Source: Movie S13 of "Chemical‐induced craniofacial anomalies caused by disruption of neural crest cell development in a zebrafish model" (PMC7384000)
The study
The authors expose wild-type zebrafish embryos (RIKEN WT) to 12 chemicals known to be teratogens in mammals, and examine the head skeleton, eyes, otic vesicles, heart and gene expression.

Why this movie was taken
It is one of a set of heart recordings at 72 hours post fertilization (hpf), one per treatment plus untreated and DMSO controls. This embryo was treated with boric acid (BA; 1 mM is the stated exposure concentration) in E3 medium. Embryos were dechorionated, exposed from 4 hpf, and the solution was replaced daily. Embryos were embedded in 3% methylcellulose and recorded under a stereomicroscope (stated for the control movie, presumably the same here). It is a single bright-field view with no fluorescent marker; colours do not report a label. The zebrafish heart has one atrium and one ventricle. Heart rate was counted in a 10-second window, and chamber size was measured at maximum diastole. Frame interval and scale are not given, and no clock is printed.

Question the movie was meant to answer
How does the heart look and beat in an embryo exposed to boric acid, compared with control embryos?

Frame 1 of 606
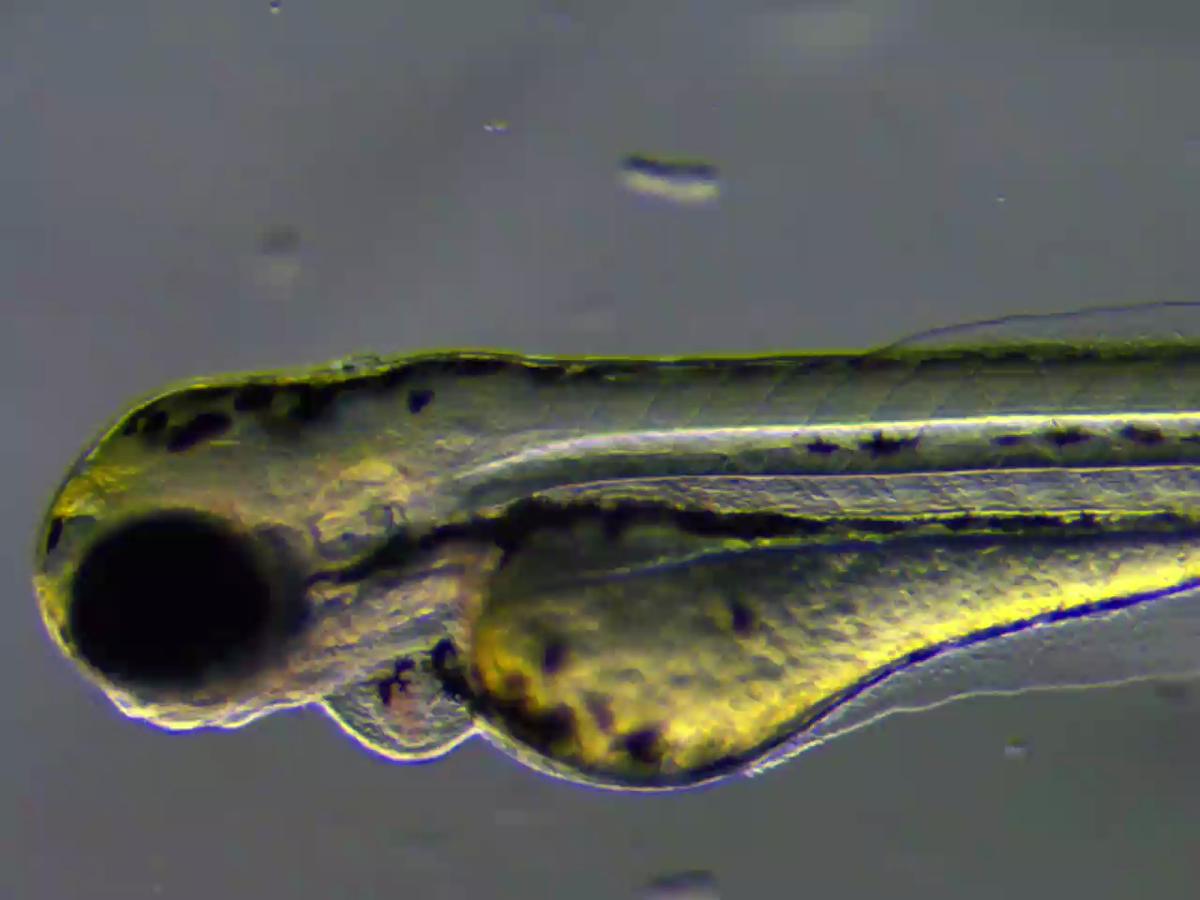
The heart of this 72 hpf zebrafish sits in the pericardial cavity, a translucent bulge between the underside of the head and the front of the yolk. Blood normally drains over the yolk into the thin-walled atrium, passes through the atrioventricular canal into the thicker ventricle, and leaves by the outflow tract toward the gill arches and aorta. Pacemaker cells at the inflow end start each wave of contraction, so the atrium fires before the ventricle. Because so young an embryo gets much of its oxygen by diffusion through the skin, it can survive with a weak heart, which makes cardiac defects easy to observe. The movie asks whether boric acid, present since 4 hpf while the heart tube formed, looped and divided into chambers, has altered its form or beat.

The body plan is intact, with a pigmented eye, an otic vesicle, a straight notochord, segmented muscle and a large remaining yolk. The pericardial wall bulges about twice as deep for its width as in the untreated and DMSO control embryos, which suggests mild pericardial oedema, or a heart still lying further toward the belly because development is delayed. A reddish tint inside probably marks haemoglobin-bearing blood, while melanophores partly hide the chambers. One still cannot show rate, rhythm or the phase of the beat.

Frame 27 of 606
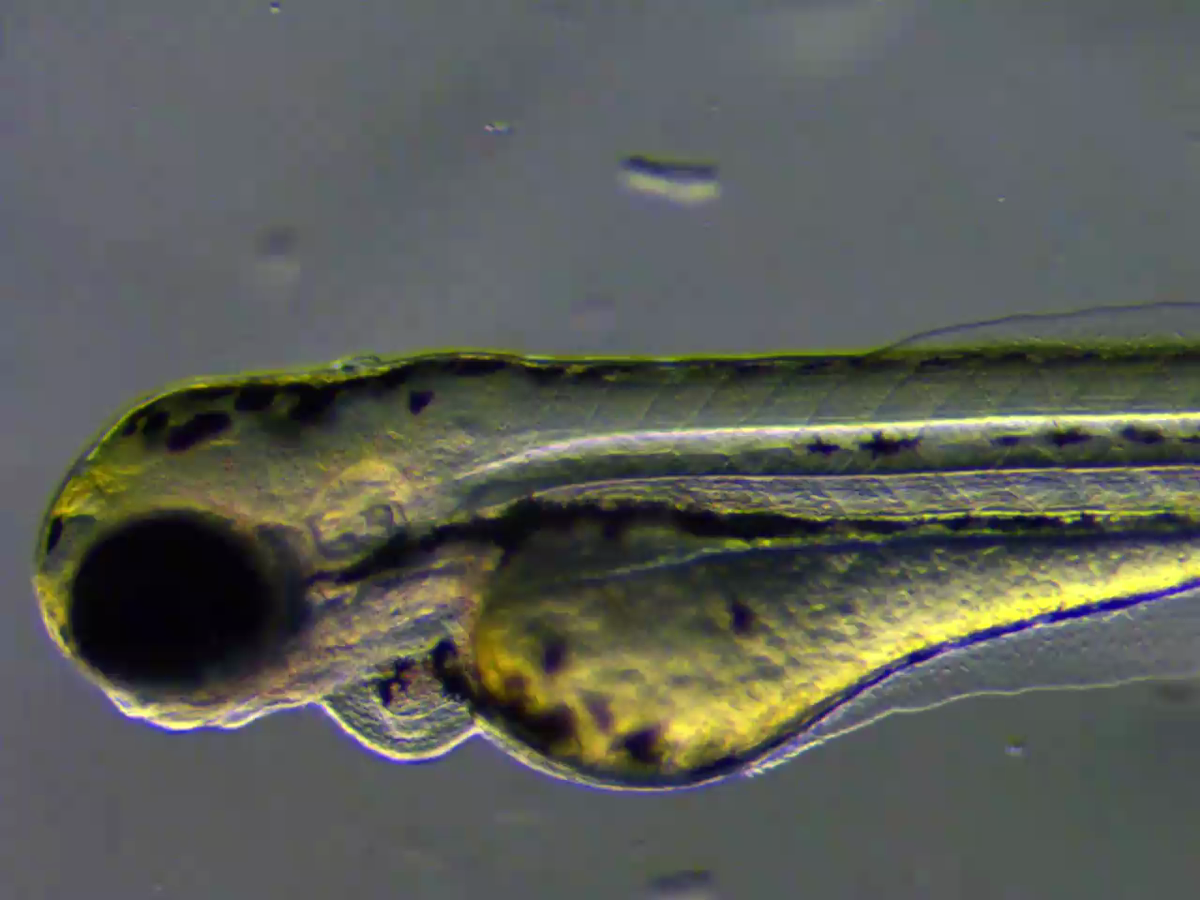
The heart is beating and moving blood. At frames 1 to 3 the ventricle probably holds a full load, a reddish patch reaching toward the belly-side wall. The patch shrinks by frames 5 to 7 and is gone by frame 9, probably by ejection, leaving nested curved outlines. From frame 9 onward the tint sits higher, among the melanophores on the yolk side, and stays there to frame 27, probably as venous blood fills the atrium. A colour that changes place inside the heart alone supports the earlier reading that it is haemoglobin-bearing blood. The head, trunk muscle and yolk stay still, so this is cardiac contraction rather than a body twitch.

The long quiet stretch is not a pause of the heart, because the picture barely updates between about frames 13 and 25, as it also does early in the control recordings.

The outer pericardial wall barely shifts, probably because one chamber fills as the other empties, keeping the total volume nearly steady. The heart therefore contracts after boric acid exposure, but this one ejection gives no rate, and melanophores obscure the boundary between the chambers.

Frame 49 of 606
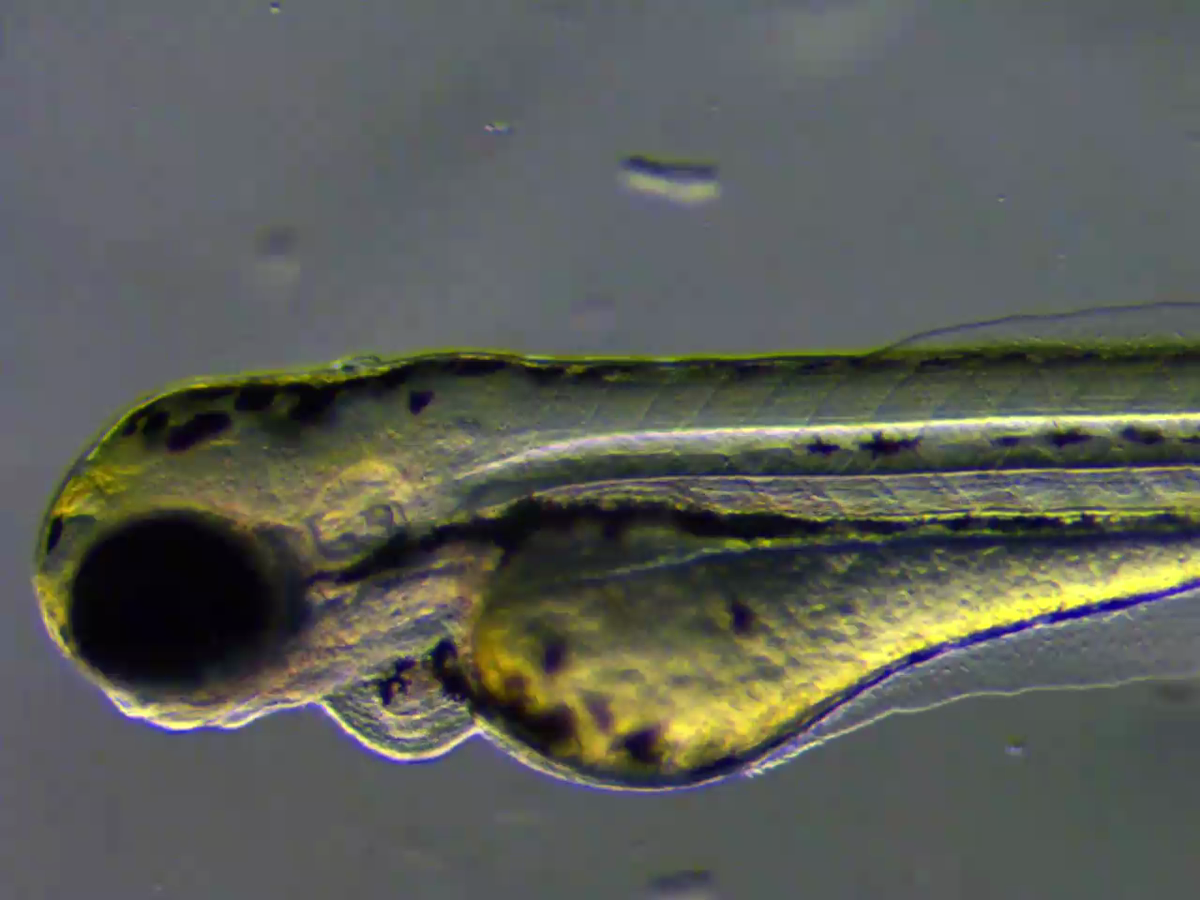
The heart fills and empties again, most likely with the ventricle relaxing to take in blood from the atrium and then ejecting it. Starting from the pale state, the reddish blood patch becomes strongest and broadest around frame 34, reaching toward the belly-side wall. It is still visible at frame 38, then mostly fades as the curved wall outlines sharpen again by frame 49. Because blood repeatedly returns to the same place, the heart is still receiving venous inflow and clearing it, rather than quivering around a stagnant pool.

The patch lies within the curved outlines, which fits the ventricle, but an atrium overlapping it in this side view could contribute. The start and end look alike, so at least one cycle probably passed; a quick beat could fall between the moments compared, so I wouldn't derive a rate. The pericardial bulge keeps its outline and the trunk stays still. Any boric acid effect on rate or chamber size remains unresolved without the control.

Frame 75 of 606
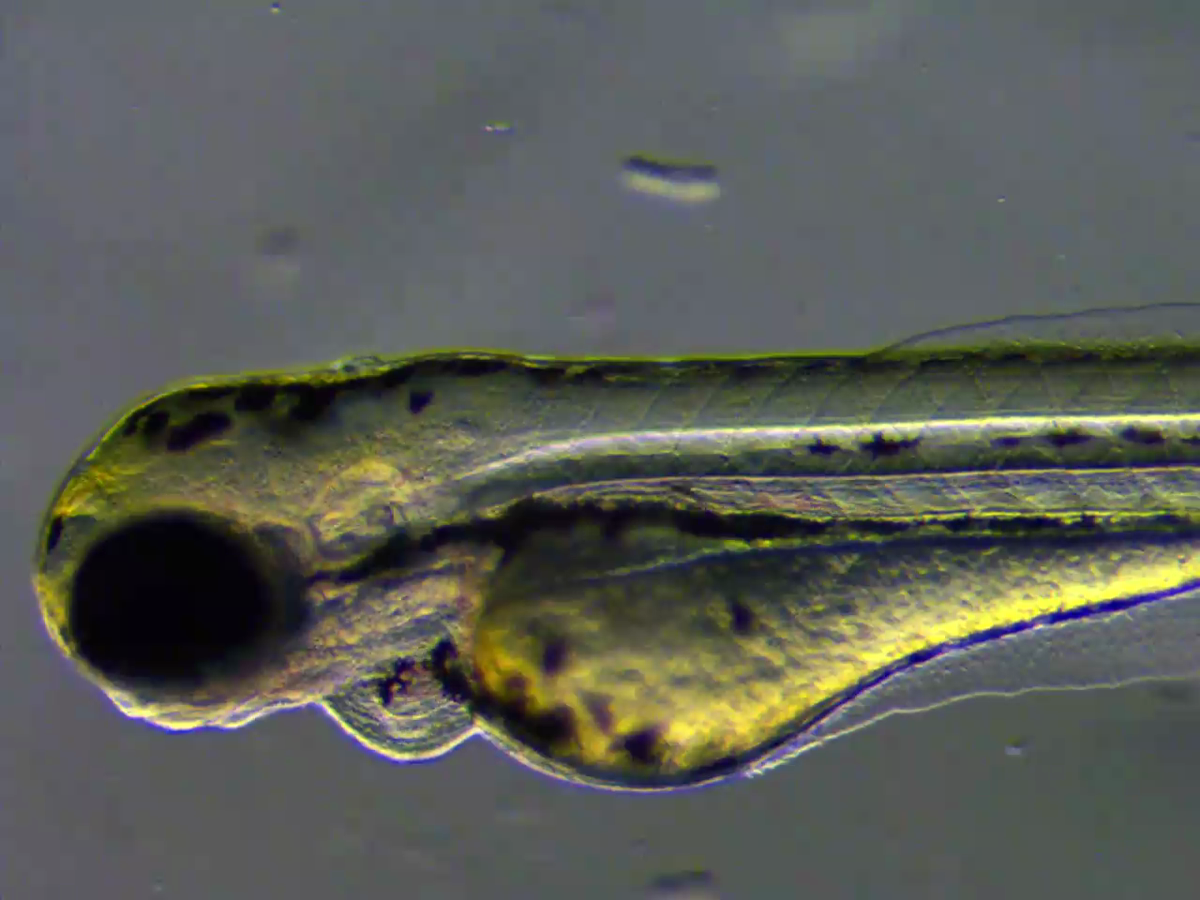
The heart runs through another filling and emptying cycle, and this time the blood appears to shift between two regions, probably the atrium and then the ventricle. A faint reddish tint lies beside the melanophores near frame 53. The blood then spreads as a stronger patch toward the belly side at frames 58 to 62, and has largely cleared by frame 66 as the wall outlines stand out. By frames 71 to 75 a small tint is back nearer the yolk, where venous blood enters, probably the atrium refilling. The two regions lose and gain blood in opposite phase, which fits the expected atrium-to-ventricle order, though overlap and melanophores leave it unproven.

The band between notochord and yolk flickers far more than the muscle above it, suggesting that blood is circulating in the trunk vessels. A redder patch there near frames 67 to 75 is not safe evidence of extra flow, because compression recolours whole blocks of this band. Strong filling near frames 34 and 58 to 62 suggests a recurring rhythm, but without the frame interval it gives no rate.

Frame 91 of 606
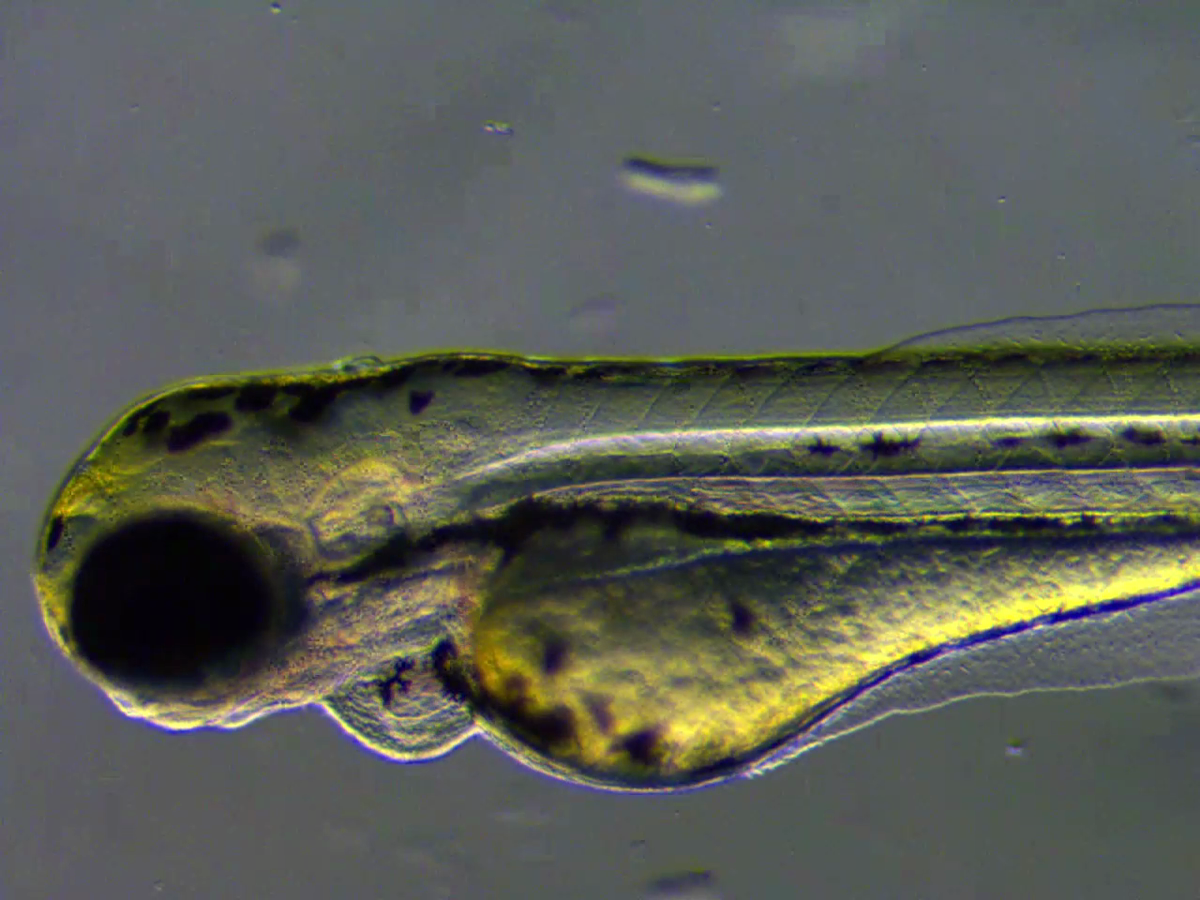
The ventricle probably completes one more fill-and-eject cycle, and the blood again takes the route suggested earlier. A small blood-tinted area beside the melanophores, probably in the atrium or atrioventricular canal, strengthens by frame 78. Blood then reaches toward the belly-side wall by frame 80, stays there through frame 86, and thins by frame 88. By frame 91 the curved wall outlines are clear again, with only a faint tint near the melanophores, as expected once the myocardium has squeezed its blood out and the atrium begins to refill.

Only one rise and fall is visible here, which makes a missed beat less likely. Together with the fillings near frames 34 and 58 to 62, it suggests a fairly regular beat roughly every 22 to 26 frames. Without the frame interval, I still can't give a rate per minute.

The trunk-vessel band keeps flickering, but its colour does not follow the beat closely enough to show pulsing flow.

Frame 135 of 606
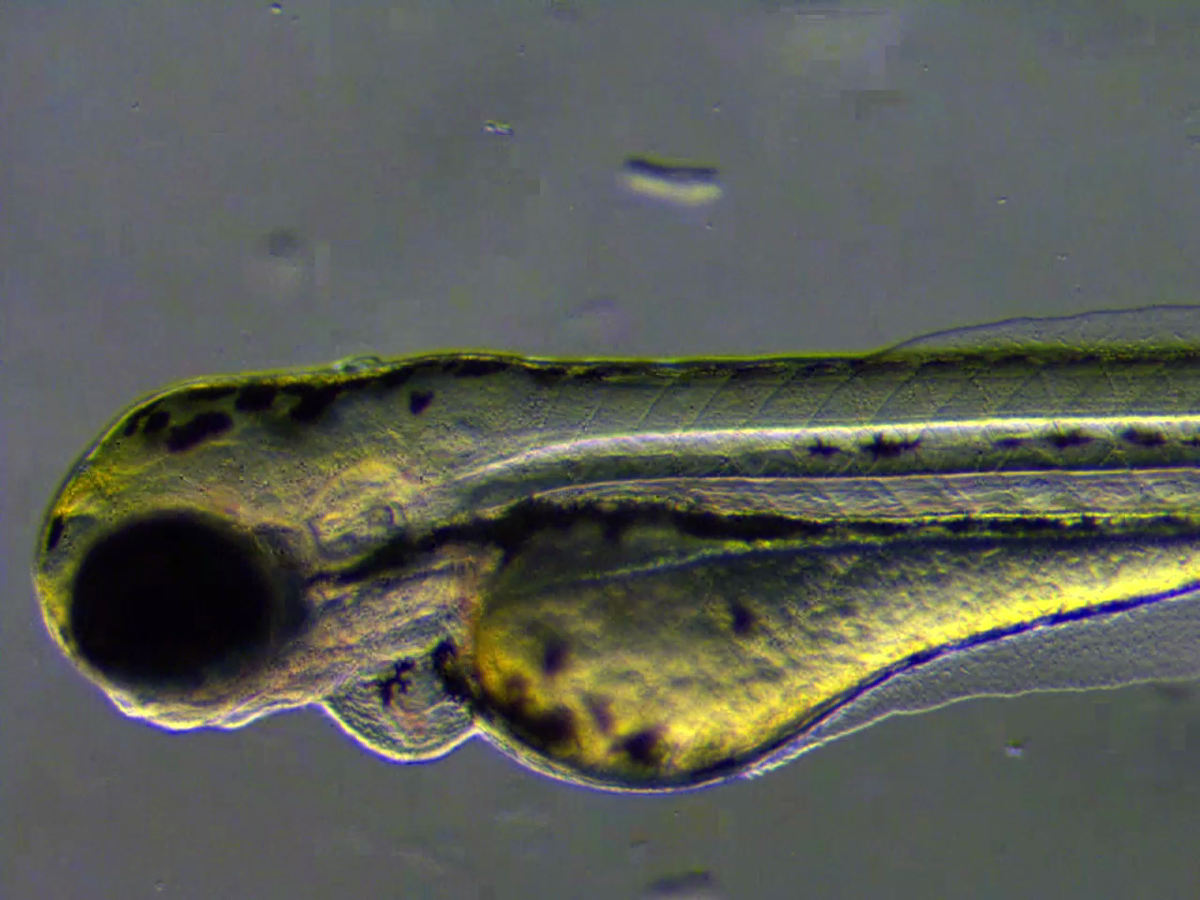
The heart beats twice in this interval and keeps its steady rhythm. From the clear state at frame 91 the atrium probably refills, its tint holding beside the melanophores to about frame 101. Blood then moves abruptly to the belly-side region, probably the ventricle, at frames 103 to 105. It has mostly left by frame 113 and that region is clear by frame 117, after ejection. Blood gathers again beside the melanophores, visible at frames 123 to 126, and by frame 129 it has shifted to the belly-side wall, a quick move that fits atrial contraction pushing blood through the atrioventricular canal. In zebrafish weak-atrium mutants, whose atrium contracts poorly, less blood flows through the ventricle (PMC5679653). The patch persists at frame 132 and is thinning by frame 135, probably as ejection begins.

Slow atrial refilling and abrupt ventricular loading are therefore distinct phases. Frames 111 and 135 look like the same late-filled phase, and the two loads are about 24 to 26 frames apart, which supports the earlier estimate. The rate per minute remains unknown. The pericardial outline is unchanged, with no sign of accumulating blood.

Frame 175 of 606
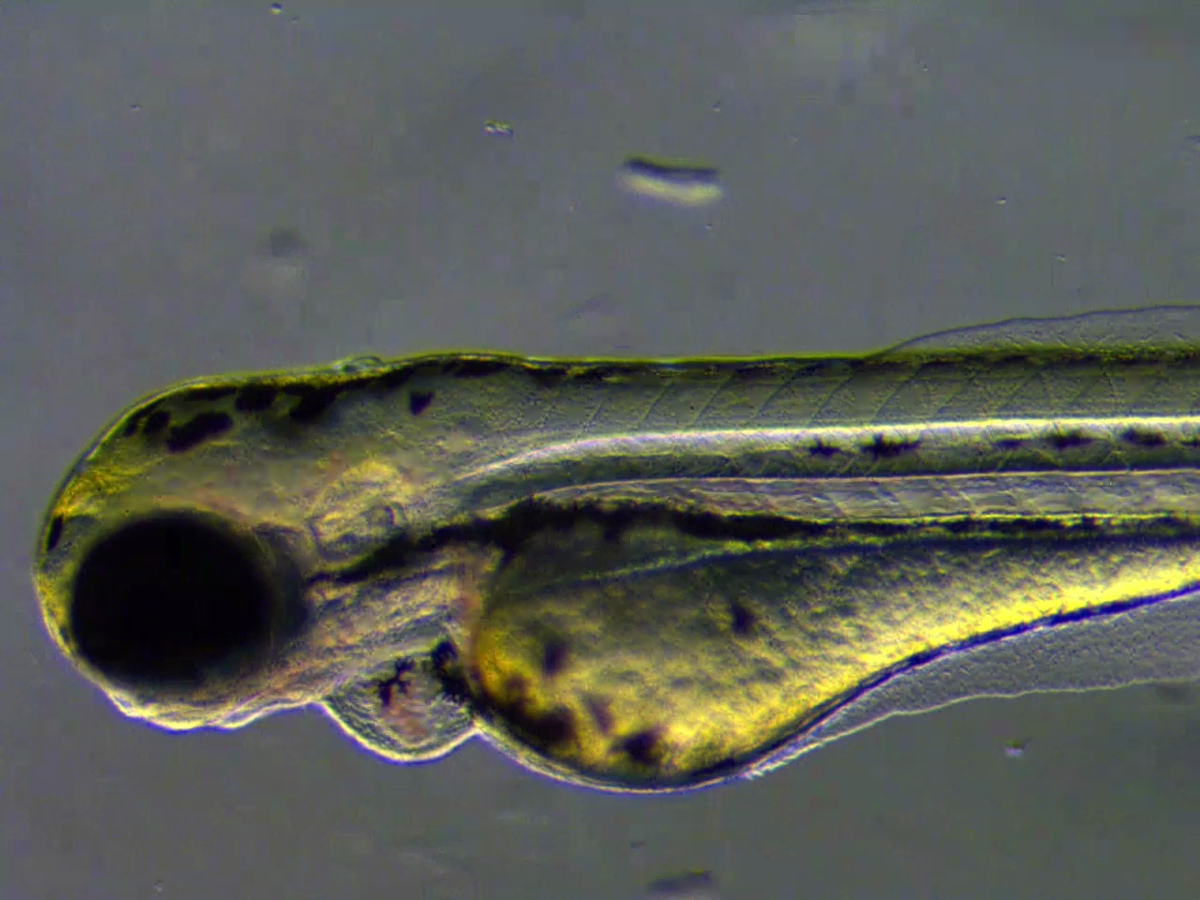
The heart keeps its rhythm, and the atrium probably starts refilling soon after the ventricle empties. Blood collects beside the melanophores at frame 151, then moves toward the belly-side wall by frames 154 to 157, as expected when the atrium contracts and loads the ventricle. That region is largely clear by frame 163, probably after the ventricle ejects. Blood is again visible beside the melanophores at frame 166 and builds there through frame 172. By frame 175 it has spread toward the belly side, starting the next ventricular filling.

The cycle still takes about 21 to 24 frames, and repeating it in the same order suggests that pacemaking and conduction through the atrioventricular canal remain coordinated despite boric acid exposure. Nearly complete clearing argues against large-scale pooling, but cannot show normal ejection or exclude slight valve leakage. The pericardial bulge has not enlarged, and the true rate remains unknown.

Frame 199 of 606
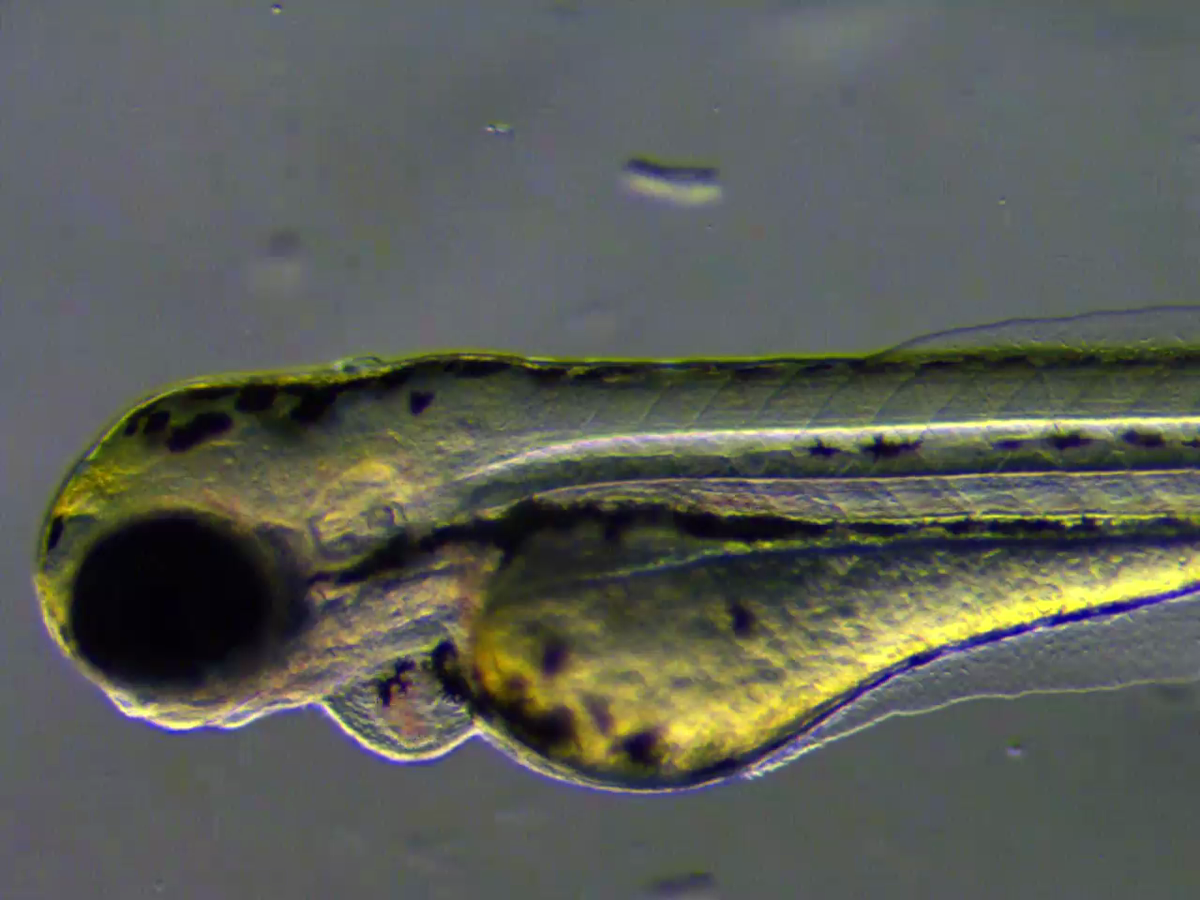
The heart completes one more beat and returns to the same phase, with the ventricle again receiving blood from the atrium. The blood loaded at frame 175 is still near the belly-side wall at frame 179 and has gone by frame 183, probably because the ventricle ejects it quickly. Blood then collects beside the melanophores from frame 187 through frame 195, as expected of an atrium filling with venous return, and reaches the belly side only at frame 199.

The ventricular region stays largely clear of blood, with its curved wall outlines distinct, for most of the atrium's filling. This suggests that little blood enters passively and that the atrial kick supplies most of the ventricle's load, although a thin layer of blood could go unseen.

Matching phases about 24 frames apart support a steady rhythm after boric acid exposure, but not a normal rate, which still needs the frame interval and the control.

